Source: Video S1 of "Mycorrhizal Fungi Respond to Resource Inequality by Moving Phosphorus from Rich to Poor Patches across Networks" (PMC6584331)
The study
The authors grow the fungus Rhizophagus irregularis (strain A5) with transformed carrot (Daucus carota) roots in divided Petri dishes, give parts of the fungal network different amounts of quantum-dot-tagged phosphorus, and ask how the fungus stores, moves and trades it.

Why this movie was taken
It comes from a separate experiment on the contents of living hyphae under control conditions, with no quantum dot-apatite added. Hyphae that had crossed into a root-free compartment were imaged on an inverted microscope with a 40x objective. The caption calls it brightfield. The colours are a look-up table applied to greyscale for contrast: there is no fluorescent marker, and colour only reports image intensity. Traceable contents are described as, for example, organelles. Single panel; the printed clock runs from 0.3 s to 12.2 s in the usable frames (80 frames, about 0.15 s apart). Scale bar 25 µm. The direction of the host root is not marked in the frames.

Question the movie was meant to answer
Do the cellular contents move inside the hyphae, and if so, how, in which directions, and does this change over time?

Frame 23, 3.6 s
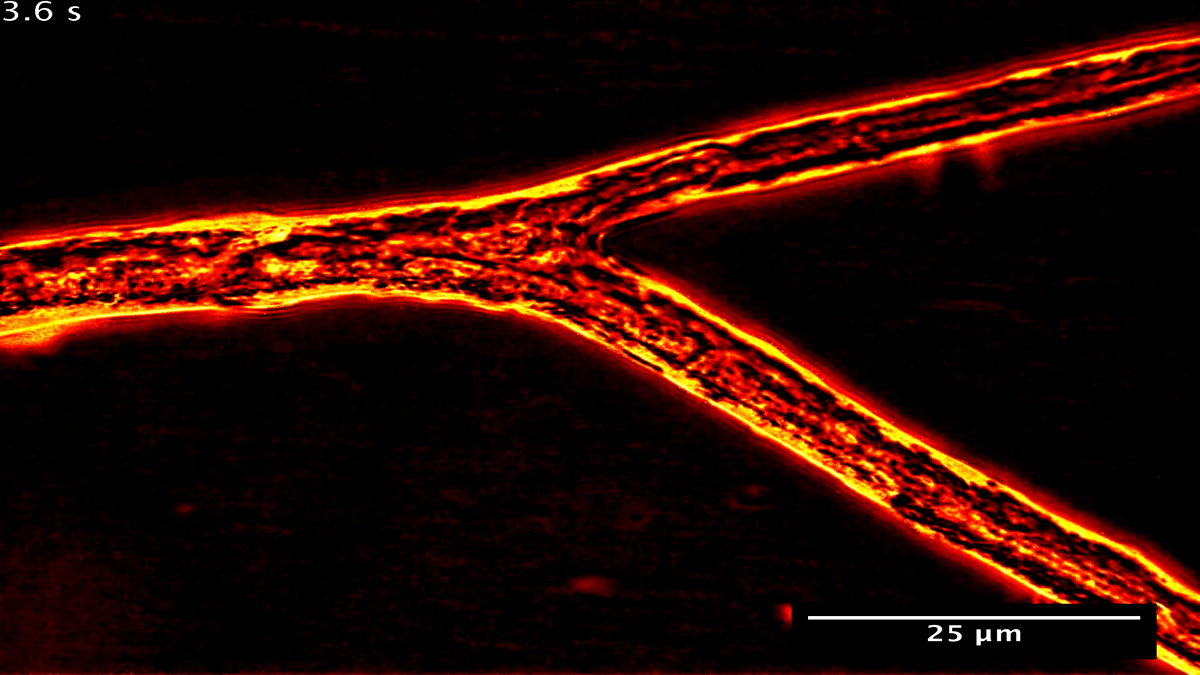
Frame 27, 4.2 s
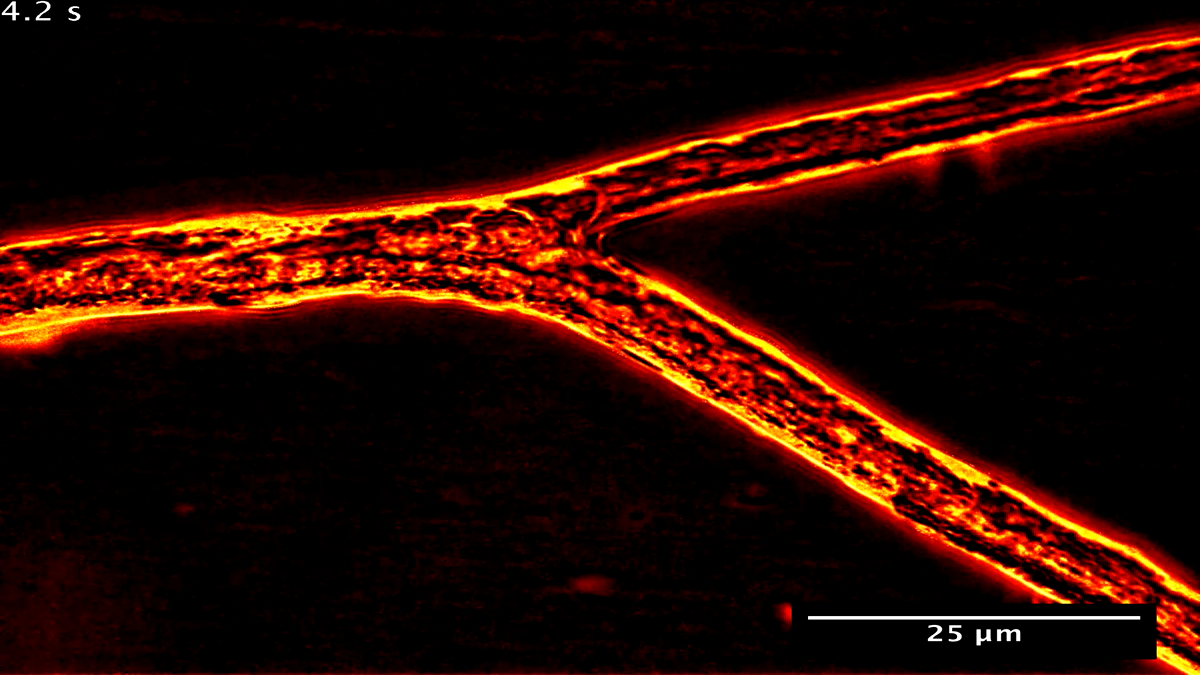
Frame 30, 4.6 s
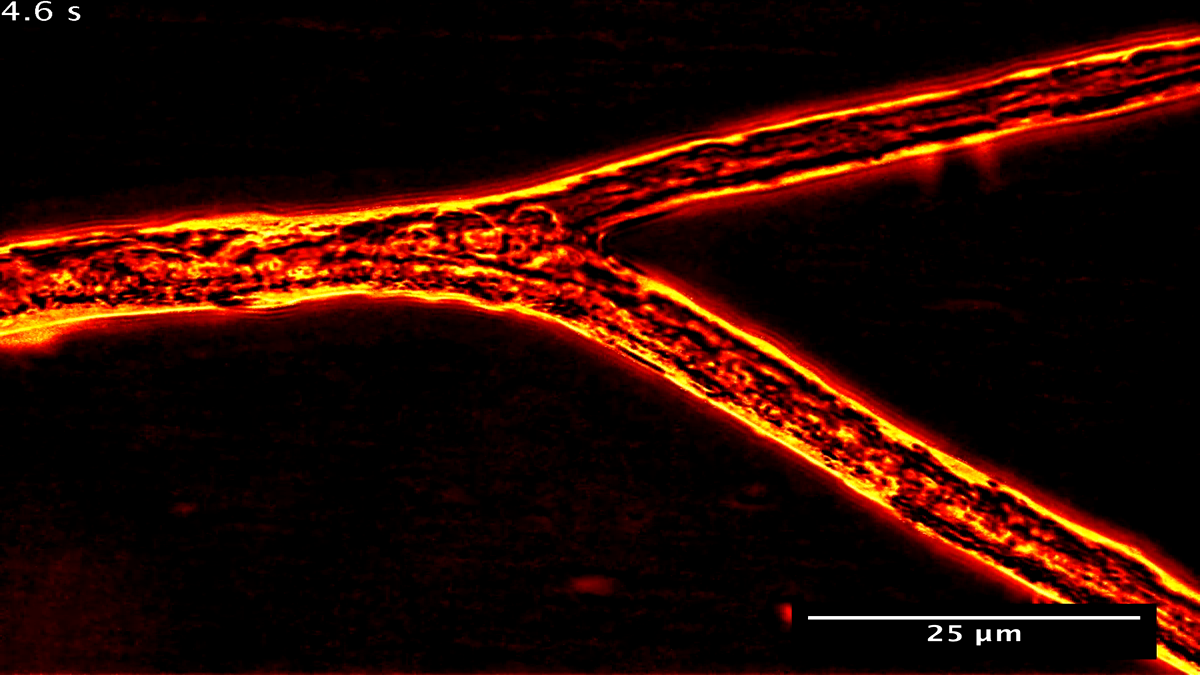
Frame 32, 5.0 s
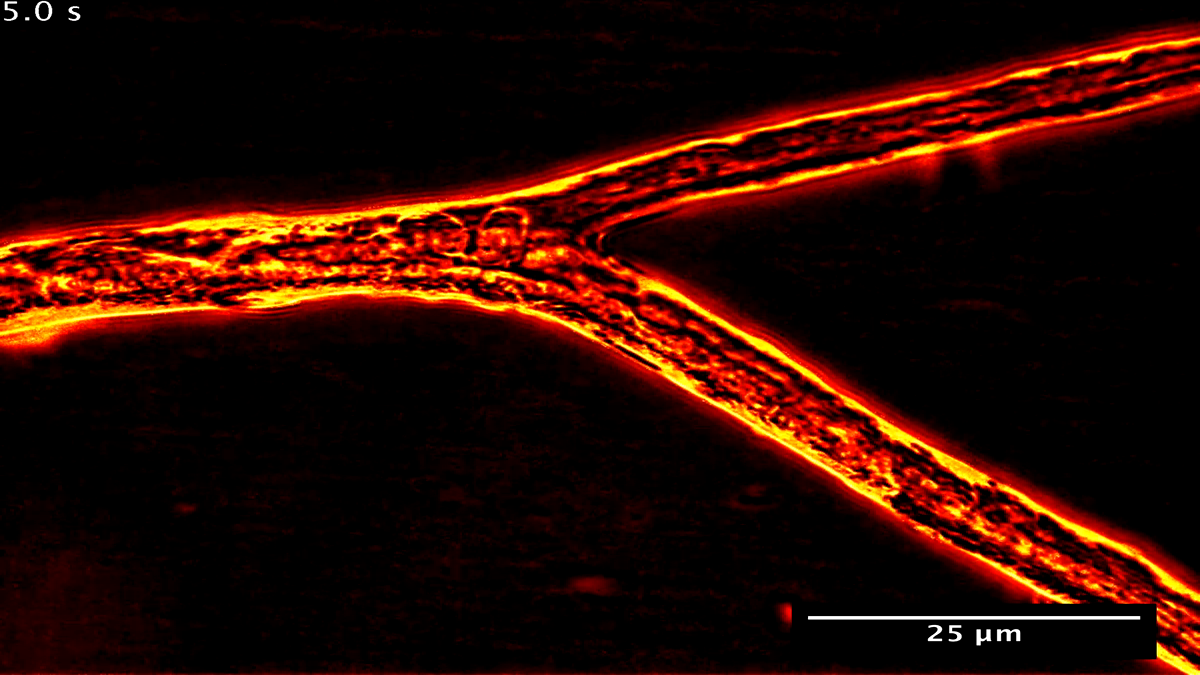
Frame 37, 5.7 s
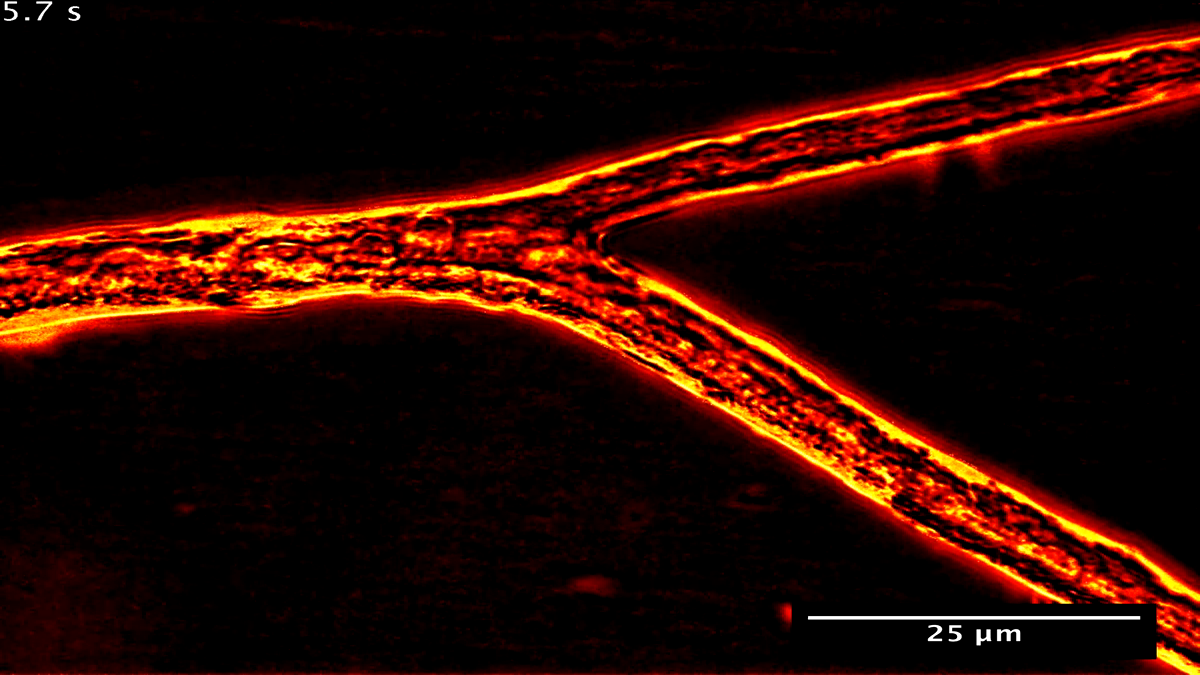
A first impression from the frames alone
The lane boundary becomes clear as counterflow grows and remains when the trunk lanes no longer oppose each other. Seen: before about 3 s granules fill the trunk near the fork without a clear dividing line. A curved line then appears and is sharp by 5 s. It is clear again at 11.4 s and still partly visible at 12.2 s, when the trunk contents on both sides head toward the fork at 4 to 6 µm/s. Inference: a mere edge between opposed streams should fade when the velocity difference nearly vanishes. Its survival hints at a real structure, such as a long vacuole membrane, an endomembrane sheet or a cytoskeletal bundle, perhaps pushed into focus or aligned by the flow. A coenocyte dividing its lumen lengthwise for two-way transport would be notable.

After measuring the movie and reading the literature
Line inside fungal thread is a stream's edge
In one filmed fungal thread, the bright line that sharpens along the middle is best explained as the edge of a stream of granules sliding past nearly still contents, though a membrane at that edge cannot be ruled out.

What could not be tested comes first. Nothing is labelled, so a membrane cannot be told from the edge of a granule stream. The two trunk lanes come close to equal speed only in the last two or three frame pairs, so whether the line fades without shear is unknown. All of this is one fork in one movie; the companion movie is too coarse.

The hypha is an open tube streaming both ways. The first reader saw a lengthwise line sharpen and thought it outlived the counterflow, hinting at an internal partition.

The sharpening is real. Contrast at the fork rises from about 150 to about 320 by frames 41-50 and remains 260-310, while walls and fixed texture stay steady and drift is small.

The timing argument fails. A continuous edge is detectable in 80 of 80 frames, including all 18 before frame 19, and the lanes differ in speed from the start. Trunk counterflow does grow. But at the fork, where the line is clearest, contents just above it are almost still in all six windows, and the step stays near 5-6 µm/s while contrast doubles. That step also persists in the last window, so the line does not outlive the shear there. Frame by frame the step is seen in 52 of 79 pairs, or 40 of 79 in raw pixels.

What changes is the stream: its edge sinks about 0.8 µm and a dark band opens above it. Contrast tracks edge height overall (rho -0.84), but mostly through one shared shift in frames 26-40.

In window averages the line's features travel with the lower stream at 4.4-5.5 µm/s. This is not the whole story. A stationary part exists, strongest in frames 25-37 and small later, and line and stream displacements agree in only 28-40 of 79 pairs. My earlier statement of no stationary part was a by-product of subtracting the mean, and I withdraw it.

The best reading is the edge of a moving granule stream (about 0.6). A vacuole membrane at that edge remains open (about 0.25): speed falls to zero within 0.15-0.3 µm, below what the optics resolve. Frame timing is irregular and the clock disagrees with the stated 10 Hz, so absolute speeds are uncertain.

The source paper reports two-way transport and reversals, and the nearest paper, PMC11882455, finds antiparallel streams in most videos. Neither, in passages read, describes the boundary. A vacuole-membrane label with a tracer photoactivated in one lane would decide.

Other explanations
1. Vacuole membrane or endomembrane sheet bordering the stream (the first reader's idea). For: abrupt speed step, dark clear zone, bright rim, a partly stationary component (0.37-0.51 in frames 25-37), and vacuoles reported in these hyphae. Against: no label; window-averaged line features travel at 4.4-5.5 µm/s and the edge height shifts about 0.8 µm. Not excluded; it may coexist with the best explanation. About 0.25.

2. Fixed cytoskeletal bundle or lengthwise sheet. For: the stationary component; a still track could lie under moving granules. Against: stationary correlation falls to 0.08-0.23 in frames 60-80, where the strip above gives 0.86-0.89, and the edge shifts position. About 0.1.

3. Pure velocity-difference edge whose contrast follows counterflow. Against: contrast doubles at a near-constant fork step; no relation near the fork (rho 0.02, noisy velocities). About 0.03.

4. Focus, drift or display artefact. Against: steady walls and fixed texture, small drift. Phase-contrast optics (40x Ph2) may exaggerate the rim. About 0.02.

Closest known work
PMC11882455 (opened in passages; the nearest): R. irregularis A5 and other strains; simultaneous antiparallel streams within each hypha and abrupt direction switching, in most of 1,600 bright-field videos. Same: two-way streams in one tube. Differs: one-pixel centre-line kymographs; no cross-width profile or boundary line in the passages read. What is left as new is only a description, from one fork, of the stream's edge sharpening at a near-constant speed step.

PMC6584331 (source, opened in passages and Methods): same streaming, no boundary analysis.

PMC4690613 (abstract opening only): velocity gradients of streaming in Nitella, a plant-like cell.

PMC10964749 (searched inside): only passing mention of streaming.

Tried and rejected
Withdrawn: 'no stationary component' (method removed part of it; a check against). Weakened: contrast against edge height, rho -0.84 overall but -0.34 to -0.40 early, late and for 5-frame changes. Contrast against speed difference near the fork: no relation, noisy velocities. Velocity-defined against intensity-defined edge: weak time correlation. Outline propagation in frames 1-20: inconsistent. Doubled speed in frames 51-59: not used, since several lanes change together and frame timing is irregular. mmc2 lane search: too coarse. Ten literature searches (33 and none left unread beyond abstracts except those named) found no paper on this line in the open subset; older journals may hold one.

